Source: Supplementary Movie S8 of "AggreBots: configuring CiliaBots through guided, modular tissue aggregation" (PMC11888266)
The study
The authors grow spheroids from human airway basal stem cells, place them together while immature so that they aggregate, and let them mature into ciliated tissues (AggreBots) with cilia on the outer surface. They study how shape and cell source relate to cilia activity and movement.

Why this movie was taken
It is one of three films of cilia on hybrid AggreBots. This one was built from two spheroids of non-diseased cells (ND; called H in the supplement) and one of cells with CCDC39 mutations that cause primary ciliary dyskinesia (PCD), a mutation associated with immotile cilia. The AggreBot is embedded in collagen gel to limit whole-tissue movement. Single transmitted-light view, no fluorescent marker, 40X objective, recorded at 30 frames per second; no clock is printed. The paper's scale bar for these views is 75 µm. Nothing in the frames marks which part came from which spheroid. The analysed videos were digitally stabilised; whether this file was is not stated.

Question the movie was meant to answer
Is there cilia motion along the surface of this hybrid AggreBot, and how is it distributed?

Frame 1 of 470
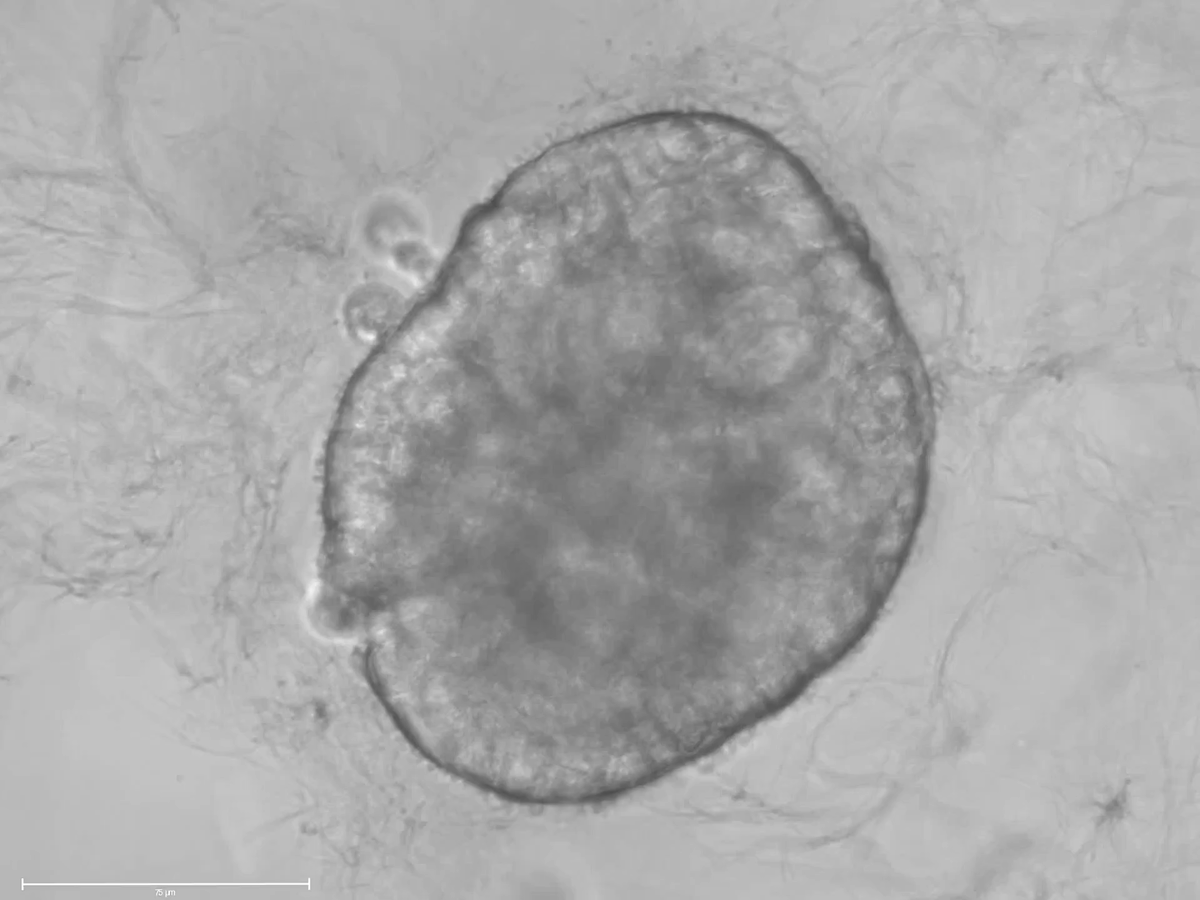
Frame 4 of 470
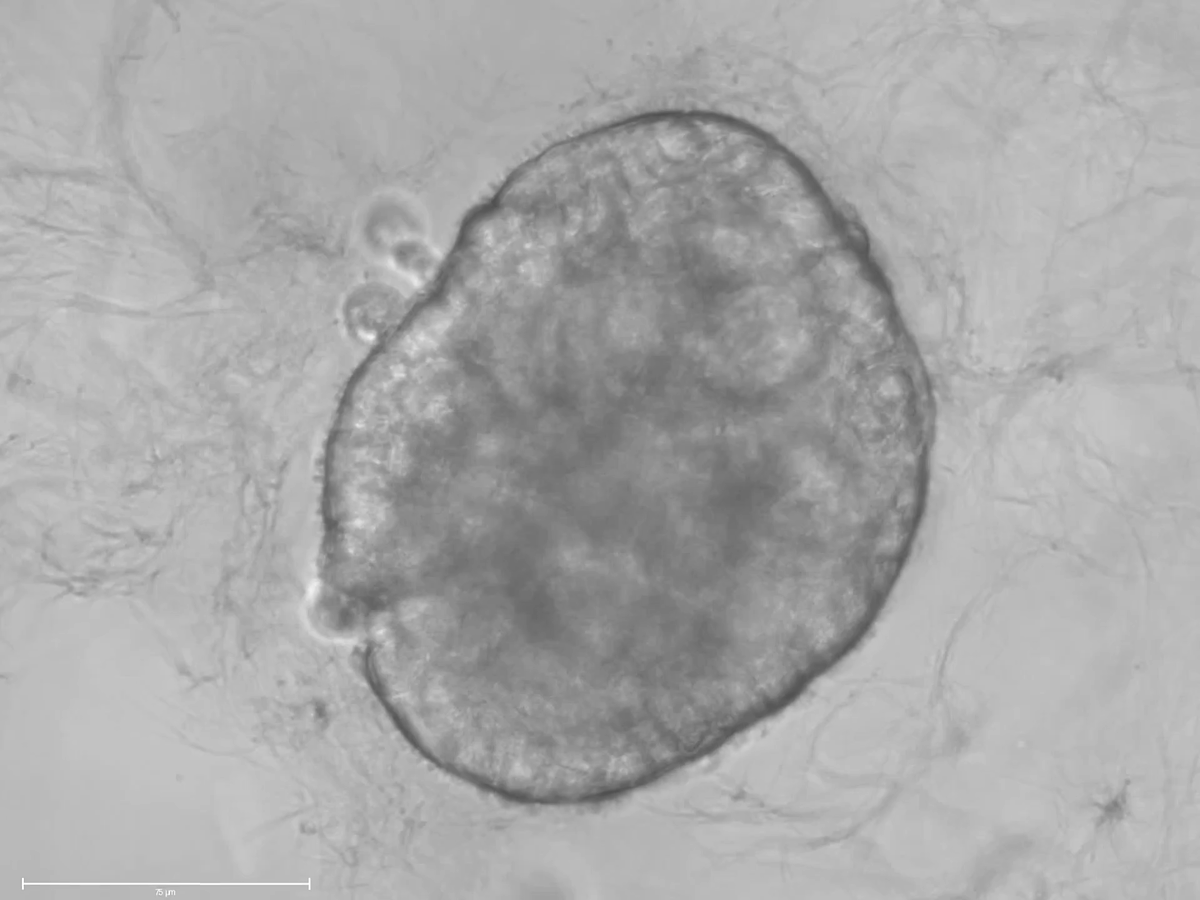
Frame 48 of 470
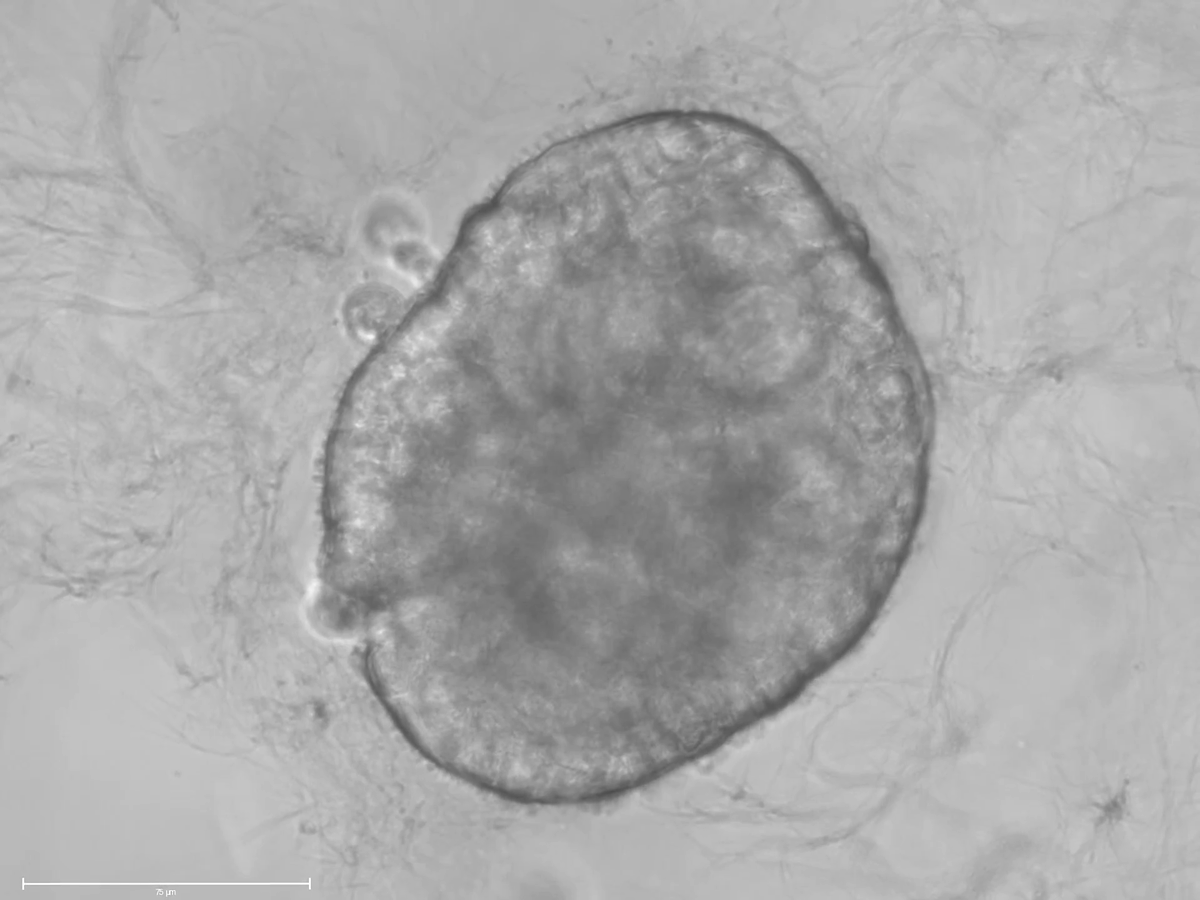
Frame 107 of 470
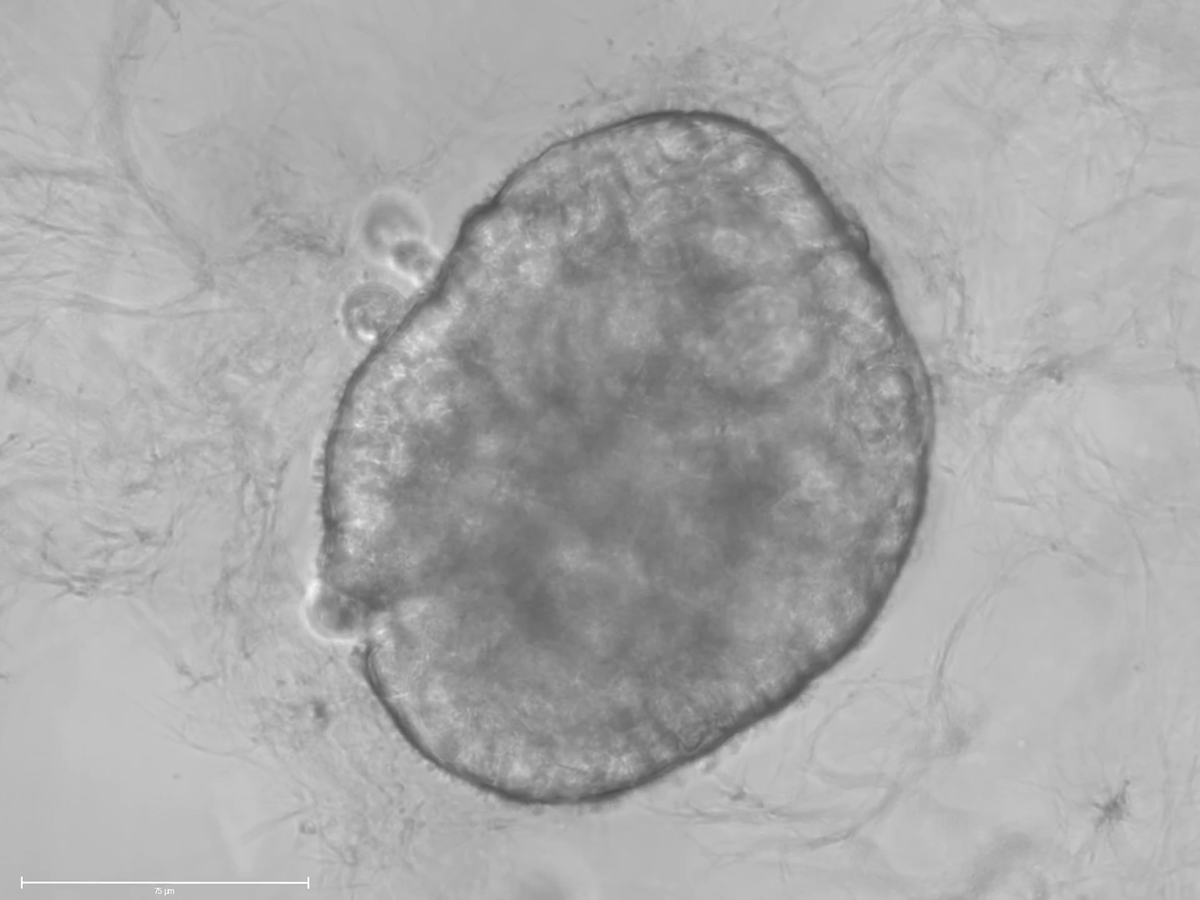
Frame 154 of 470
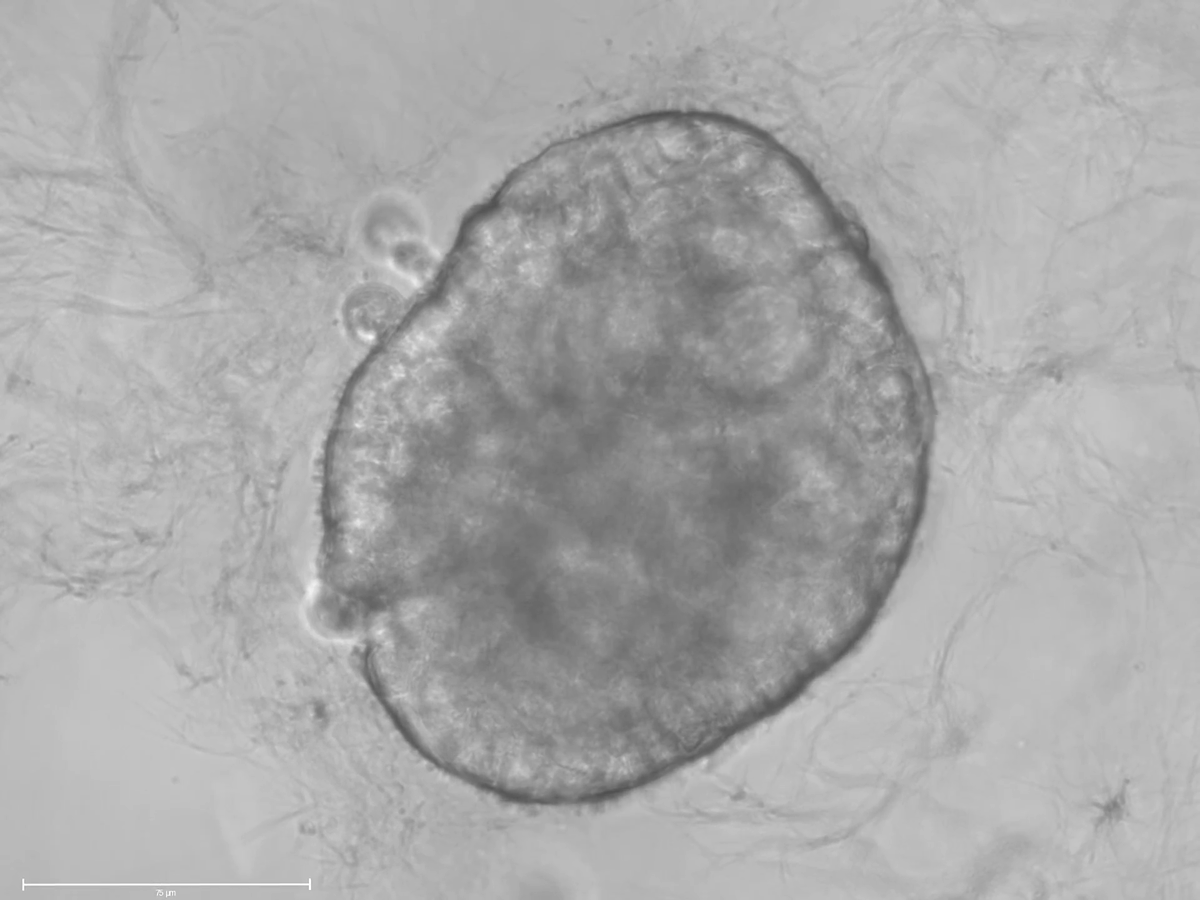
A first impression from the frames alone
Cilia-like projections stand on the quiet flank but do not beat. Seen: projections about 2 µm tall keep their outline while tufts elsewhere on the same edge sweep. The notes put tip motion at no more than about 0.05 µm here and above 1 µm for several beating tufts. Both edges are similarly sharp, so focus or registration is an unlikely cause. Known: CCDC39-mutant cells build cilia with disorganised axonemes that move little or stiffly. Inference: these may be built but nearly immotile mutant cilia, shorter than the roughly 5 µm beating fringe. Short height could also mean growing ND cilia, microvilli or attached matrix.

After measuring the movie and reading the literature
Still, cilia-like projections line the tissue's quiet side
On the side of the hybrid tissue where nothing beats, 16 of 19 small cilia-like projections stayed still for the whole film, as expected if the mutant cells build cilia that cannot beat, although nothing in the film shows which cells are mutant.

Which cells carry the mutation cannot be seen in this film, and no embedded all-healthy or all-mutant film exists, so cell source is inferred throughout. What can be seen is clear. On the notched flank of a tissue built from two healthy spheroids and one CCDC39-mutant spheroid, small upright projections stay still while tufts elsewhere on the rim sweep.

I registered the film (jitter 0.03 pixel), unwrapped the rim and measured each projection. On the quiet arc 16 of 19 move less than 0.05 µm RMS: 11 of 11 above the notch but only 5 of 8 below it, where the quiet zone grades into the beating bottom. On the beating arcs 0 of 34 are that still. The arcs were hand-set with the motion map in view, so that contrast is partly built in. Interior tissue moves as little as the still projections and collagen slightly more; a 0.05 µm sway added after decoding was detected. The quiet edge is at least as sharp as the active one, so defocus is not the cause.

Both sister films repeat it: 26 of 26 and 38 of 38 still projections on the quiet arcs, 0 of 16 and 0 of 14 on the beating arcs. S9 carries a motionless palisade 3-4 µm tall; in S7 some are probably collagen. The quiet share of the rim rises with mutant content in three of three films, 26-31%, 52-57% and 68-70% for one third, one half and two thirds. One tissue per composition is thin evidence, but it points to the mutant domain.

The length claim does not hold as stated. Measured the same way in single frames, quiet projections have a median height of 3.4 µm above the contour and beating tufts 3.9 µm, with overlapping ranges; the other films differ by 0.5 and 0.3 µm. A texture measure even gave taller fringes on the quiet side in two of three films. Microvilli, attached matrix or stalled healthy cilia remain possible for individual projections.

The paper already states that these cells make immotile cilia, draws them standing still, and maps this flank as inactive in Fig. 4. Figs 2 and 5 and the supplement do not show the projections. The nearest outside paper I opened scored spheroids from a CCDC40 patient as immotile or stiffly flickering; CCDC39 cilia are elsewhere described as stiff and flickering. What is left as new is a count and a motion limit. Tubulin and CCDC39 staining of a filmed hybrid and high-speed film would test identity, length and flicker.

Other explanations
1. Short growing or stalled ND cilia: about 8%. For: no genotype mark; slightly lower height. Against: 21-28 day tissue, contiguous quiet arcs, quiet share following PCD content in 3 of 3 films.
2. Microvilli, blebs, mucus: about 10%. For: blocky clumps, debris cells nearby. Against: ordinary microvilli are about 1 µm or less (established knowledge); height and density are close to those of the beating tufts; S9 palisade.
3. Attached collagen, or ND cilia jammed by gel: about 9%. For: fibres along the rim in S7 and matrix below the notch here. Against: projections stand perpendicular to the rim; other gel-facing arcs beat freely; the projections (0.02 µm) move less than nearby collagen (0.04-0.05 µm).
4. Artefact (defocus, registration, codec): about 1%. Against: edge slope, 0.03 px jitter, quiet-rim pixels still fluctuate. Caveat: the sensitivity test was injected after decoding, so codec suppression of very small flicker is not excluded.

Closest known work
PMC5364668 (opened, passages) is nearest outside the source: outward-facing nasal spheroids from PCD patients, including a CCDC40 case scored 0 Hz, 'immotile/stiff flickery'. Same: non-beating cilia on 3D airway spheroids, partner gene. Differs: one genotype per spheroid, no still-versus-beating comparison on one rim.
PMC11888266 and PMC12467051 (opened, passages): same tissues and the claim of immotile-cilia domains; projections not shown or measured.
PMC11274998 (opened, passages): CCDC39/CCDC40 cilia are built, stiff, reduced amplitude or flickering; no hybrid.
PMC11385084 (opened, passages): CCDC39 PCD cells have stainable cilia with ineffective motility.
PMC3509786 (id recalled, not confirmed as the CCDC39 gene paper): not in the open collection.
Left as new: only the count and displacement limit for still projections in three hybrid tissues.

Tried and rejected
Clear shortness: same-method heights differ by only 0.3-0.5 µm in medians, with overlap; the generic texture height gave quiet higher in 2 of 3 films.
First automatic count (11 in 69 µm) missed the tallest projections; replaced by a check.
Stillness of every projection: 3 of 19 fail the 0.05 µm limit.
Spectra of still projections have a low peak at 2.3-2.8 Hz, shared with interior tissue and right-hand collagen, so read as whole-field jitter and not beating. Left-hand collagen has a 4.9 Hz peak, so gel is moved somewhat by the beating.
Threshold segmentation failed in S7 and S9 and was replaced by a path search. Registration runs 9 and 12 failed; replaced by 13. The scale-bar control is unusable because registration shifts it.
Searches for CCDC39 cilia length gave no usable open measurement.

